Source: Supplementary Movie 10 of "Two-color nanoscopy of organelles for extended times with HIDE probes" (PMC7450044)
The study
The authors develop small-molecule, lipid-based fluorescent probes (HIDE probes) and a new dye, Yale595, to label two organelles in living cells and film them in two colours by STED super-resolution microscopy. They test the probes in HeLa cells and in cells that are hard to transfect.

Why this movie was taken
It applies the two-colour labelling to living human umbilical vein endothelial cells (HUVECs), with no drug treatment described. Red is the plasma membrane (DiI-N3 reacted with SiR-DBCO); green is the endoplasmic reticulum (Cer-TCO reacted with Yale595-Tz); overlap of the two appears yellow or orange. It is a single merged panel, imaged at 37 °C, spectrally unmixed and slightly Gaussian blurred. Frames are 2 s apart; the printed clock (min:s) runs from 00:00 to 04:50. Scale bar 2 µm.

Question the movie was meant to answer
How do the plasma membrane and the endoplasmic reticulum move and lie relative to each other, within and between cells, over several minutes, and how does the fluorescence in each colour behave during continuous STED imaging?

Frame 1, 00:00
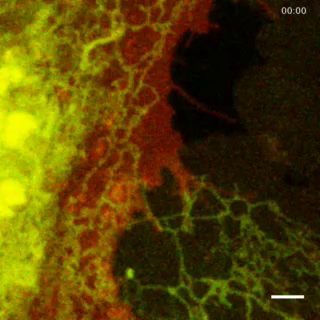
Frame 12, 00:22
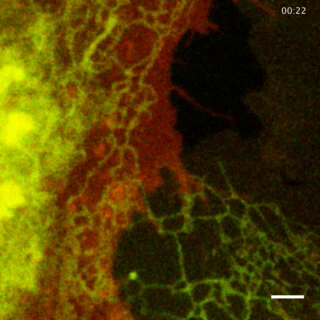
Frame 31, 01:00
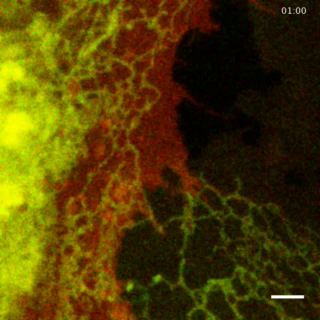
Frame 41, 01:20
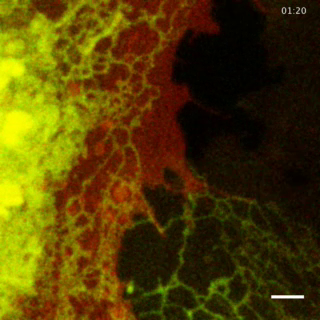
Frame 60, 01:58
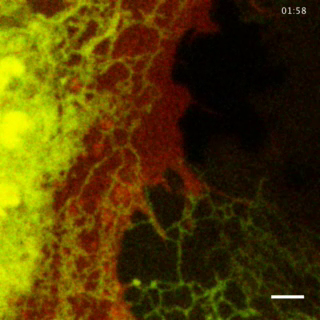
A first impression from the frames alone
The neighbour's ER re-forms and keeps an attachment at another cell's projection tip. Seen: an ER loop touches the projection tip at 00:00, stands clear at about 00:32-00:42, and an ER strand joins the same tip again from about 00:48 to 04:50. Most tubules around it turn over in that time, and the link moves with the tip when the projection lengthens. Known: ER makes regulated contacts with its own plasma membrane, and in epithelial cells ER associates with E-cadherin contacts in a tension-dependent way. Inference: a projection pressing into the neighbour may create a local ER-plasma membrane contact site, so that one cell's protrusion positions another cell's ER. Overlap in one optical plane, or a projection crossing a naturally stable ER junction, could look the same.

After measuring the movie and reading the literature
Neighbour's ER stays beside an advancing filopodium
In one filopodium measured in one movie, a neighbouring cell's internal membrane tubule stayed alongside it for almost five minutes as it lengthened, an association the authors had already reported and counted in this same movie.

The tests that would settle the meaning (depth-resolved imaging, tether or junction markers, cells labelled separately, a perturbation) cannot be run on these files. What follows is one measured filopodium in one movie.

The first reader noticed one endothelial cell's finger-like projection keeping company with its neighbour's ER. That is correct, and the authors report it. With colours separated by coefficients measured in the movie, an ER tubule lies along the distal filopodium in 146 of 146 frames, covering 98% of the stretch just behind the tip and ending about 0.31 um short of it. The filopodium advances 1.08 um, and an ER side branch shifts forward too. The branch is not rigidly fixed, its position was measured relative to the tip, and a nearby tubule and the second filopodium also moved about 0.4 um the same way, so part of this is shared movement. The green is real ER: its ratio to red is about 0.88 here, against 0.19 on a filopodium of the same cell over empty gap and about 0.15 on a HeLa filopodium over glass.

The 'lost and re-formed attachment' is overstated. ER on the shaft never leaves. In frames 15-25 a loop attached to it shrinks away and a new arch appears, with a dim bridge above background in between. A very short break is still possible. Later an ER-only strand extends beyond the tip for about 26 s and swings up into another link. These look like ordinary tubule growth, sliding and ring closure.

Is it more than chance? Only 0.8% of random placements in the ER-poor area match it, but 9% do across the whole neighbour, and coverage falls slightly late in the movie. The tip-to-skeleton distance also went against it, though that skeleton was faulty. The paper's flip control favours real association: 7 against 1 in this movie, 4 against 1 and 3 against 0 in two others, which I confirmed only by eye.

I favour spatial coupling (0.60). A shared track or pushing (0.35) is at least as likely as a true contact (0.25); neither cause nor mechanism is tested.

The paper reports the association in its text (13 of 15 cells), Fig. 4c, where arrowheads mark this filopodium, Supplementary Fig. 18 and the movie legend. Reviews and papers on desmosomes and cadherin adhesions show related ER organisation. Only tracking detail from one filopodium is new.

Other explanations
1) Shared track or pushing without molecular contact, 0.35: an ER-only strand lies in line beyond the tip at 88-114 s, and nearby structures shift too; against: nothing here tests it.
2) Chance overlap in projection with a lasting ER tubule, 0.25: for, the 9% whole-neighbour null and no z data; against, the 0.8% sparse-area null and the published flip control.
3) ER of the protruding cell inside its own projection, 0.10: for, the flank strand runs up toward that cell's body; against, tubule ends join the neighbour's network and one filopodium of that cell over the gap has almost no ER colour.
4) Bleed-through or drift, 0.05 together: against, colour ratios; drift is not zero.

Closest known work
Nearest, opened: PMC7450044 (the source), same cell, same filopodium, same claim, with counts and a flip control. New here: only the tracking detail for one filopodium (ER end 0.31 um behind the tip, side branch shifting forward, linking strands exchanged) and the correction of the 'lost attachment'.
PMC11317759 (opened, passages): review; ER tubules mirrored at desmosomes and ER-PM contacts at hepatocyte junctions; junctions, not filopodia. Its primary paper PMC10960982 could not be opened.
PMC8247578 (opened, passages): ER extension to cadherin adhesions, tension dependent; no filopodia in passages returned.
PMC3632088 (opened, passages): ER-PM junctions form near the leading edge and slide on tail withdrawal; within one cell.
PMC3946293, PMC10917420 (abstracts only): VE-cadherin trans-endocytosis; ER-PM contacts at focal adhesions.

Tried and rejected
Tip-to-nearest-skeleton distance went against the reading: median 8 px, only 31% of frames within 6 px. I set it aside because the skeleton broke along the shaft and missed tubules visible in the overlay, and because ER ends about 5 px short of the tip. The route-bottleneck measure could detour, so the gap was rechecked by column minimum and by eye. The first gap-filopodium profile was misplaced and redone on its ridge. The second filopodium's tip edge was unreliable late (one window jumped to 220), so it was not used as a second case. Movies 12-13 not quantified: arrows overlie the data and they are noisier.

